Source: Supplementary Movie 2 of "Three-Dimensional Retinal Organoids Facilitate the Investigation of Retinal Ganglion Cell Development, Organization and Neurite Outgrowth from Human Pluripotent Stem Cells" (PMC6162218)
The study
The authors grow retinal organoids from human pluripotent stem cells, plate organoid-derived retinal ganglion cells (RGCs), and test how substrates and soluble factors affect their neurites and growth cones (the structures at the neurite tips).

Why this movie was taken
It belongs to the live imaging of RGC growth cones with the guidance cue Netrin-1. Cells on glass-bottom dishes were filmed for 20 min in growth medium; 50 ng/mL Netrin-1 was then added to the bath and the same growth cones were filmed for another 20 min. This file is cited for the Netrin-1 condition; it is unsure whether it also includes any of the period before addition. Single panel, label-free differential interference contrast (DIC) in greyscale, no fluorescent marker; 60x objective with extra 1.5x magnification; images taken every 10 s. The cell line filmed is not stated. No clock, label or scale bar is visible in the first and last frames.

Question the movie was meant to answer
How do the shape and position of an RGC growth cone change over time when Netrin-1 is in the bath?

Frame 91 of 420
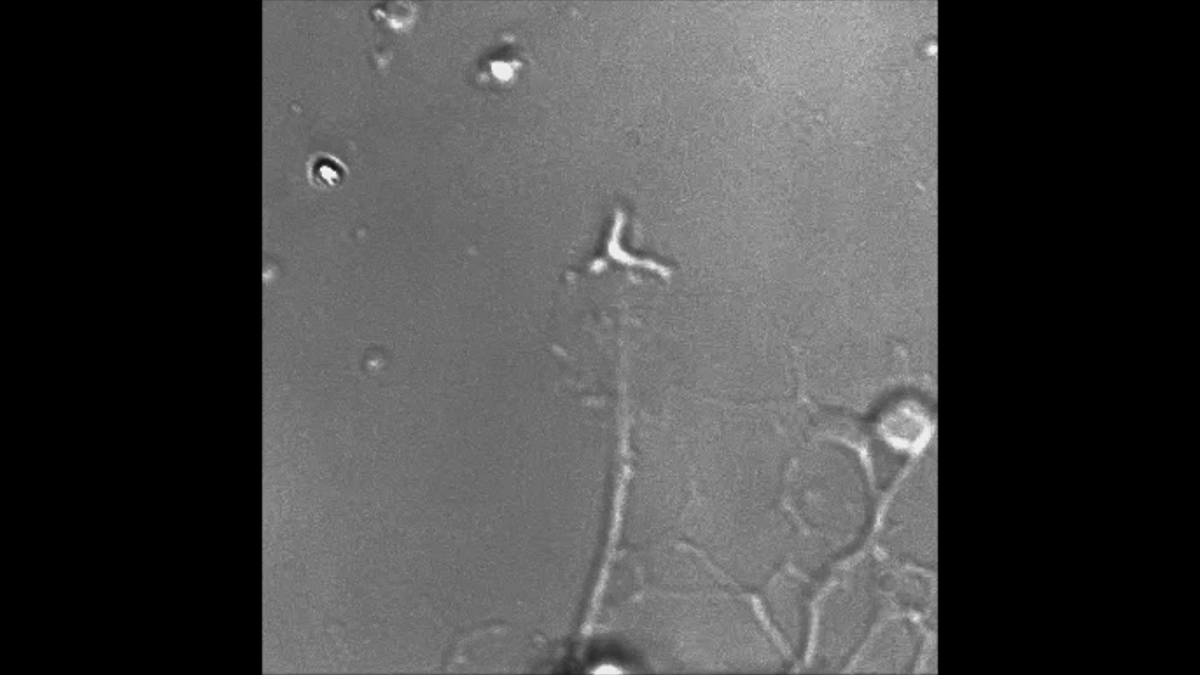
This retinal ganglion cell neurite is probably in an exploratory state, with a compact, strongly ruffled tip, and it is still untreated: the movie's opening title reads "Growth Cone Before Treatment". A long, nearly straight shaft leaves the edge of a rounded, thick body, probably its soma or a cell cluster, and fades as it nears its end, as expected where a neurite flattens into a thin growth cone. Ahead of it stand thick, angled ridges with short side projections. I read these as folded lamellipodium and stout filopodia lifted off the glass, though DIC shows only gradients in optical thickness and cannot identify actin. Faint specks flanking the distal shaft may be thin side protrusions or material left on the substrate. Nearby, another rounded cell and a branched neurite network provide neighbours, but this tip faces open substrate.

In growth cones generally, actin assembles at the leading edge and flows rearward; adhesion and microtubule entry turn protrusion into advance. In frog RGC axons, Netrin-1 in the bath speeds growth, although laminin interferes with attraction to it [PMC4852451]. A bath cue imposes no direction, so the later test is of protrusion, spreading, advance or collapse, and this segment supplies the baseline. One frame cannot show whether this cone is advancing or retracting.

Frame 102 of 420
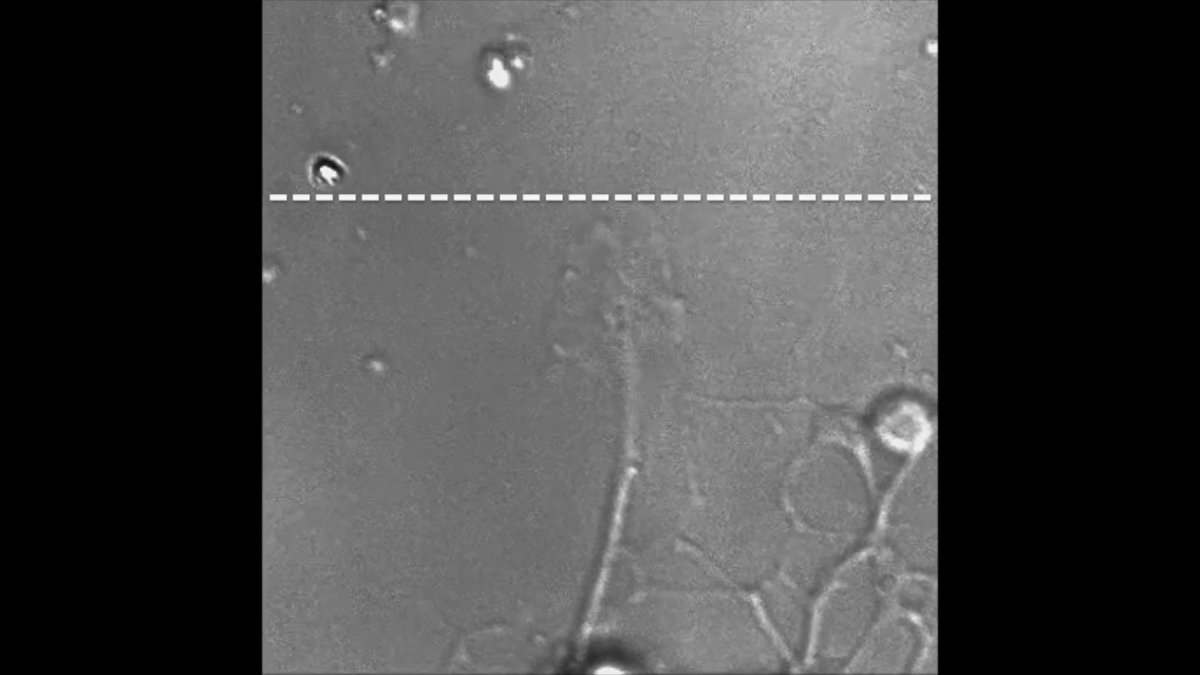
The growth cone is remodelling its front: the upright folds collapse and give way to a broad, thin sheet close to the glass. The ridges first swing and merge into a short transverse ruffle, then shift back toward the shaft and fade, leaving faint veil-like membrane ahead of a granular zone at the shaft's end. Neighbouring cells keep their contrast, so defocus is an unlikely cause. The rearward shift fits actin retrograde flow carrying ruffles inward while they settle or disassemble, and the granules are probably organelles in the central domain, though DIC cannot confirm either. The earlier "compact" tip was therefore probably a transient ruffle on a wider, nearly invisible cone.

The faint front lies about where the ridges' tip stood, so the cone has spread without clear net advance. The dashed line added just ahead of it is presumably the authors' position reference. Because this is the before-treatment segment, the ruffle turnover is the cone's own activity without added Netrin-1.

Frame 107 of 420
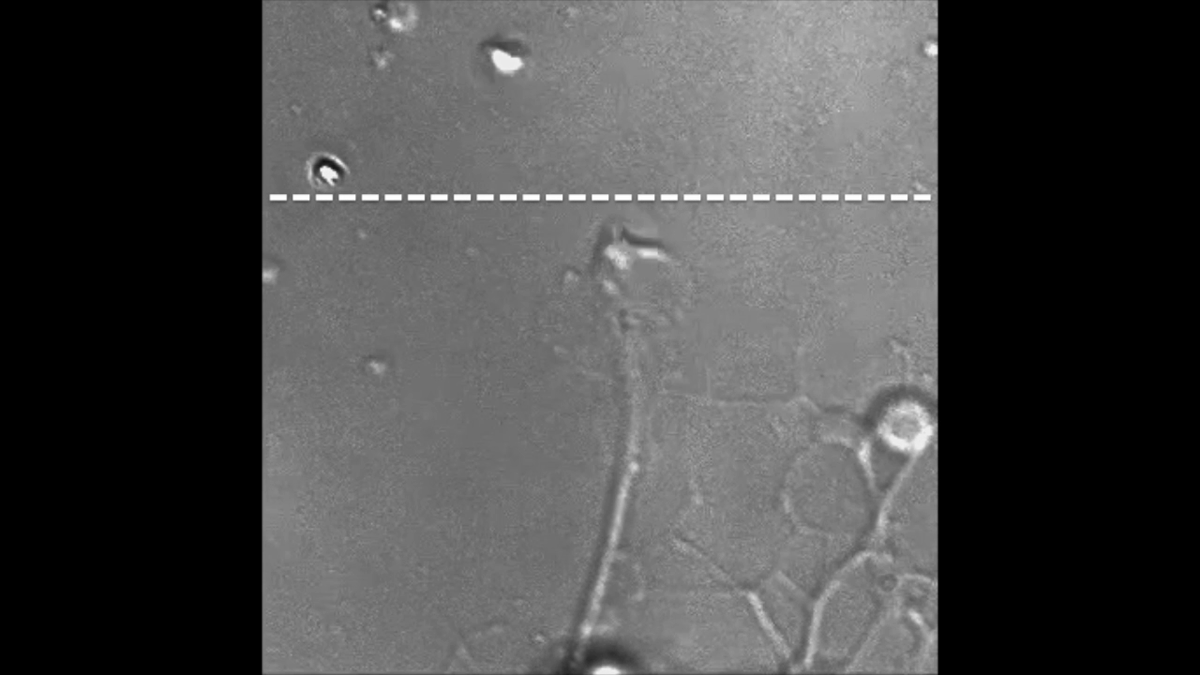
The growth cone begins a second ruffling cycle, turning its flat front back into thick folds. It starts gradually: a small bump rises at the leading margin and shifts slightly rearward, while a side ruffle moves in toward the granular zone and fades. The front then builds up abruptly, first as a steep knob with a ridge along one flank, then as a stout crest running sideways across the cone's front. This recurrence supports reading the first compact tip as a transient ruffle.

Probably actin assembly pushes the margin out faster than adhesions can hold it, so weakly attached membrane lifts and folds; local contraction of the edge could look similar. The granules at the shaft's end hardly move and the front stays short of the dashed line. So the cone is reshaping its periphery without clear advance of its central domain, and in this untreated segment the ruffling is spontaneous.

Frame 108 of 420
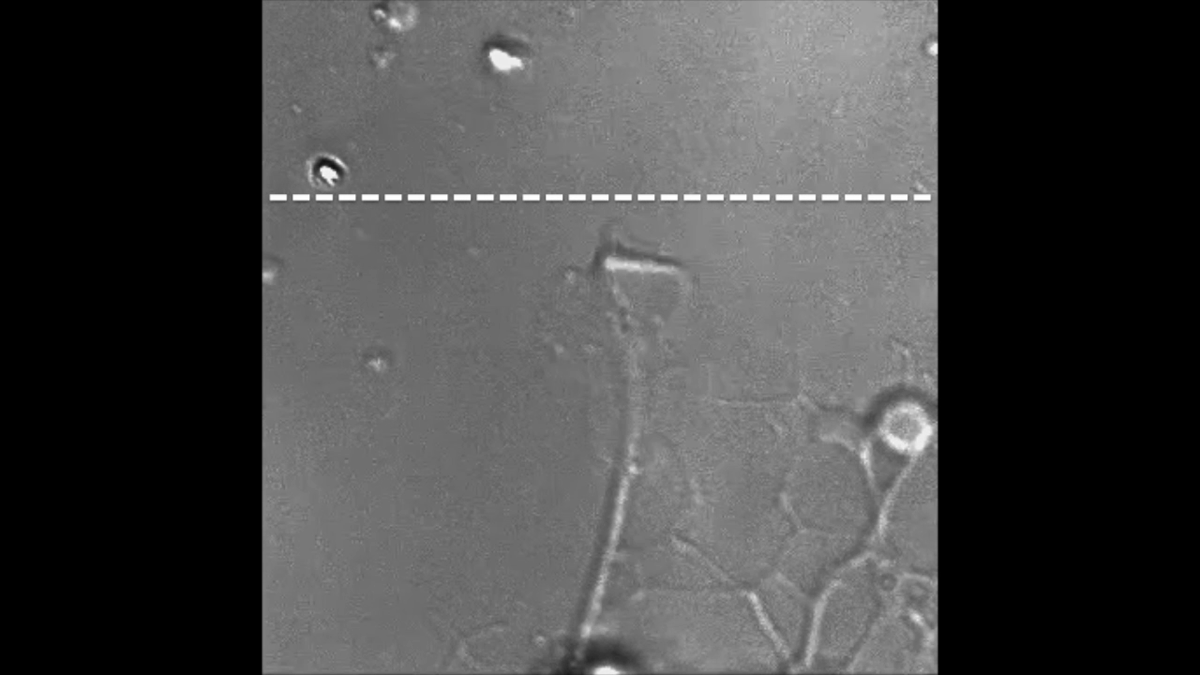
The growth cone joins its separate folds into one taut ruffle across the whole front. The knob and the sideways crest, distinct a frame ago, are now a single straight ridge, set slightly closer to the shaft. From its two ends, faint margins converge on the granular zone and outline a fan-shaped cone with a smooth, thin interior. This supports the earlier view that most of the cone is a flat, nearly invisible sheet.

Fainter membrane persists ahead of the ridge, so the fold probably stands on the sheet behind the true edge. Its rearward step fits a ruffle carried inward by actin retrograde flow. The straightness suggests membrane under tension between the two corners, perhaps from actomyosin or from adhesions there, though a front edge that has partly peeled and folded back would look similar.

The shaft's end stays in place, so the untreated cone changes shape without advancing.

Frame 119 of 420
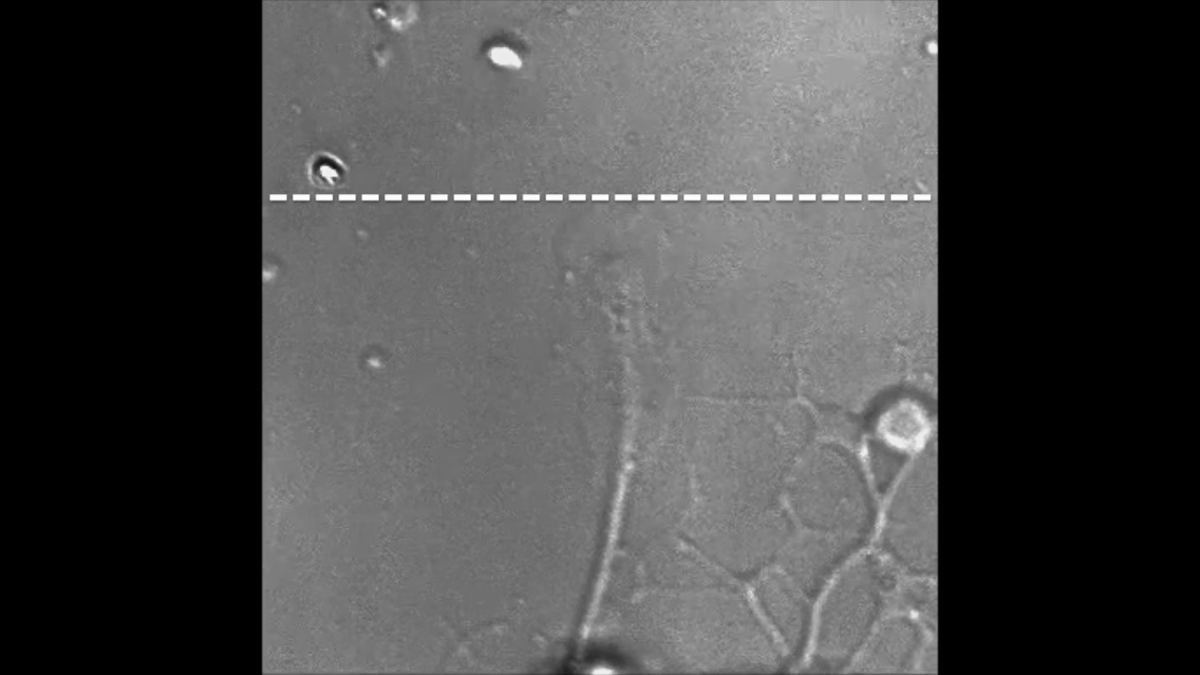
The growth cone completes its second ruffling cycle, clearing the tall fold from its front and flattening again. The straight crest loses its hold first at the corner away from the neighbouring neurites. The remainder swings onto the opposite flank as a short, steep ridge, then moves more gradually back to the granular zone, where it breaks into small lumps and disappears. As the ridge swings, a fine projection, probably a filopodium, briefly points from the cone's axis toward the dashed line.

This path fits retrograde actin flow carrying the ruffle inward, with the fold probably flattening as its actin is disassembled at the border of the central domain. From its rise to its disappearance the whole cycle lasts about 2 min. Some membrane could also be internalised there, but DIC cannot show that. Faint membrane stays ahead of the ridge throughout, which favours a fold riding on the sheet over a peeled-back edge.

At the end, a broad, very thin veil reaches close to the dashed line, and granules lie slightly farther forward within it. The cone has re-spread, perhaps with organelles starting to enter the sheet, but sustained advance remains unproven.

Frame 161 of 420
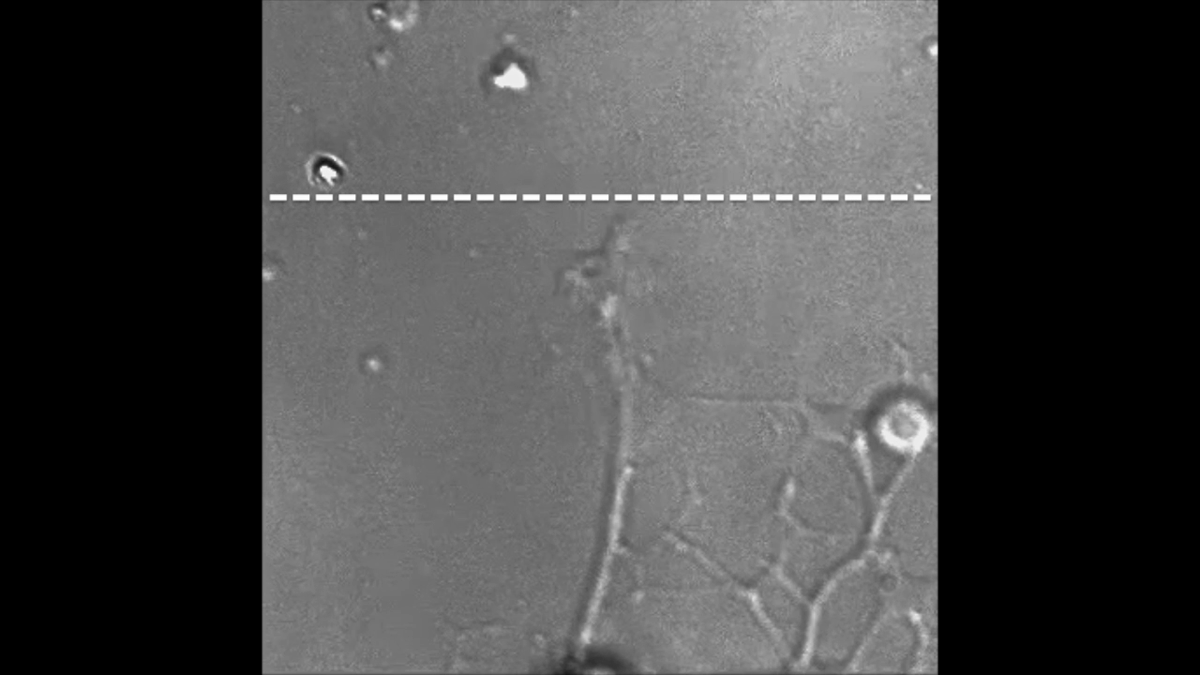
The growth cone runs three more ruffling cycles without holding new ground, about one every two to two and a half minutes. From the flat veil, it first raises an angular crest with a fine projection, probably a filopodium or fold edge, that reaches the dashed line before the crest breaks into lumps and flattens. Next, a steep fold on the flank facing open substrate and a knob at the line merge into one tall arched ruffle across the whole front. This arch sweeps back to the granular zone in little more than a minute, shrinking as it goes. Then two steep folds rise and collapse inward, leaving a narrower, branched protrusion short of the line.

Repeated inward passage strengthens the retrograde-flow reading: actin assembly probably pushes membrane out, but too few adhesions grip the glass to convert it into advance. The granules fell back before thickening again at the neck, so my suggestion that organelles were entering the sheet is weakened.

Nearby, a neurite loop opens, leaving a blunt, thickened tip, and a faint upright side process fades from view, perhaps only through focus. Remodelling is thus not confined to this cone and occurs without added Netrin-1.

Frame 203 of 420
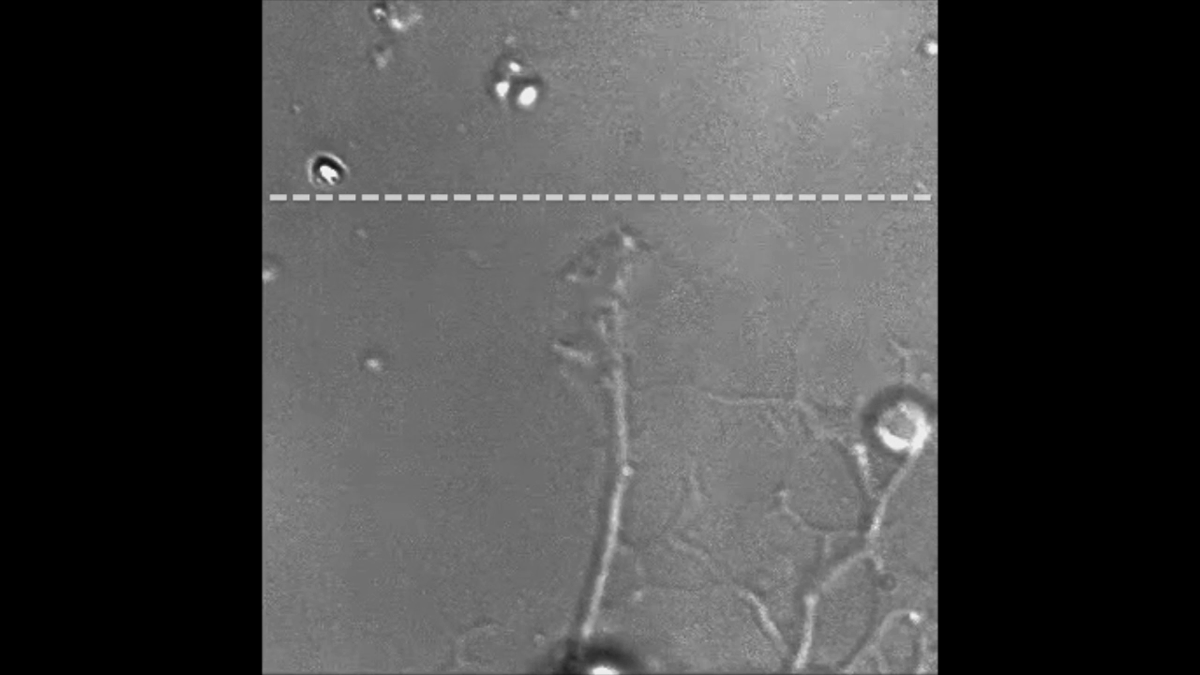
The growth cone shifts its ruffling to the flank facing the neighbouring neurites, then probes ahead without keeping that reach. A fold first swings along this flank and clears, and a narrow projection briefly reaches the dashed line. A second fold then rises on the same side and lengthens into an arc bordering the fan, so protrusion or its rearward clearance is probably stronger there for a few minutes. After it clears, a knob near the line stretches into another narrow projection, which touches the line for under a minute before giving way to a lower, pointed front. Lumps and a short outward fold appear on the opposite flank and at the neck, so the bias does not last.

Behind, the shaft becomes sharply outlined over a longer stretch toward the cone. It may be consolidating, as when microtubules bundle and the membrane narrows; a fixed thin neurite gains only a little contrast, so focus explains part of this at most. The cone itself has not clearly advanced.

In the neighbouring network, the blunt process loses its lower stem while its curved link remains, perhaps through detachment or zippering onto the thicker neurite. The upright side process that had faded is visible again.

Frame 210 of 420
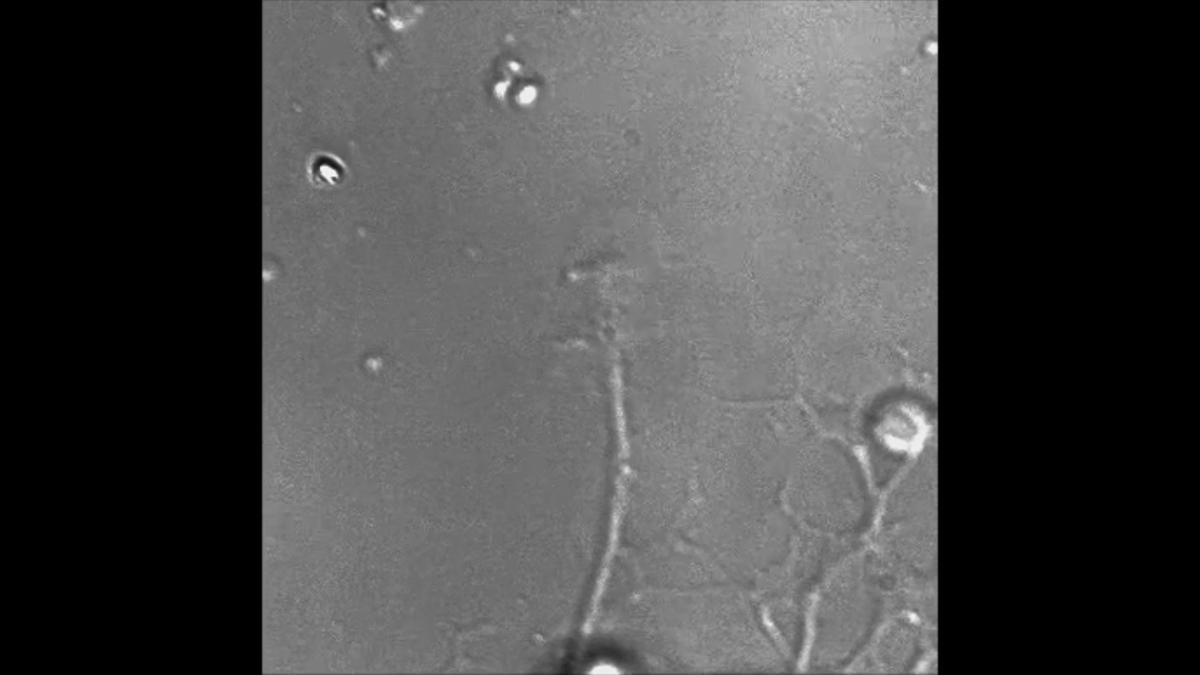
The growth cone withdraws its pointed front and flattens, then folds its membrane into a new ruffle farther back. The peak sinks first, leaving a compact lump on the flank facing open substrate. A small knob then forms on the cone's axis, and a low crest joins the two across the cone. The prominent relief now sits farther from the former line than the peak did, though an almost invisible veil may still extend ahead.

Behind it, the slim neck loses its continuity and becomes a faint, lumpy zone, while its side fold shrinks. The neck just behind the fan has therefore probably respread, but the shaft behind that keeps its sharper outline, so consolidation there remains possible. Small rounded bodies stand out more clearly in the lumpy zone during the flattening. Similar bodies have been visible there since early in the footage, so they are more likely persistent vacuoles or organelles than macropinosomes newly formed by these ruffles.

The cone ends this before-treatment stretch still recycling its front, without established advance.

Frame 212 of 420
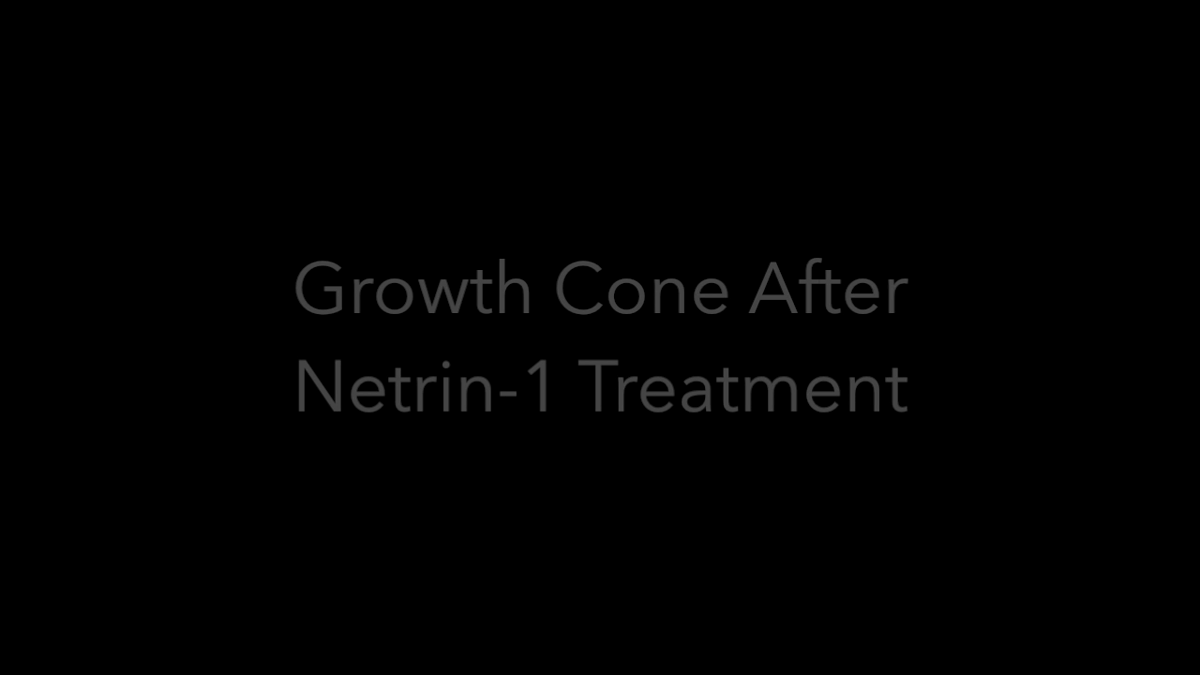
The growth cone is not visible here, so this interval shows no new behaviour, but the title "Growth Cone After Netrin-1 Treatment" marks the change of condition. Together with the opening title, "Growth Cone Before Treatment", it makes the cone filmed so far the untreated baseline. Its repeated ruffling, inward clearance of folds and failure to hold new ground are therefore its own behaviour, probably driven by actin turnover and weak or short-lived adhesion. The neighbouring neurite remodelling likewise happened without added Netrin-1.

Ruffling alone therefore cannot count as a Netrin-1 effect in what follows. A growth-promoting response, probably through DCC, should show as protrusions that persist, with the granular zone and shaft end moving forward behind them; collapse or withdrawal would suggest the opposite. The time skipped during addition is unknown, and adding medium can itself disturb cells or focus.

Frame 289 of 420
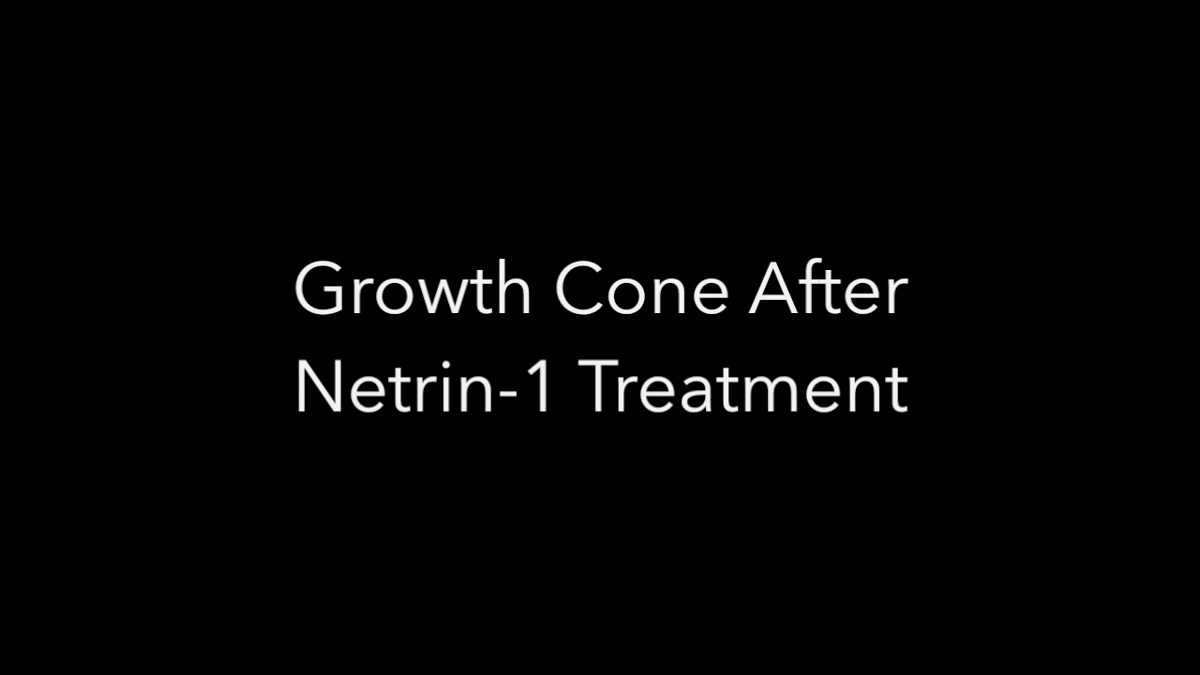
The growth cone stays out of view throughout this interval, because only the title announcing the Netrin-1 footage is shown, so nothing can be said about how the cell responded. These frames are editing time rather than minutes in the cue, and they cannot be used to time a response.

When the cone returns, any difference from its last pre-title state, a flattened front with a ruffle set back toward the shaft, could have arisen during the unfilmed gap. Because the untreated cone already changed shape this much within a few images, a different outline at first sight would not be evidence of Netrin-1 signalling. Change that builds up across the treated footage would be stronger evidence, though with one cone it would still be only suggestive.

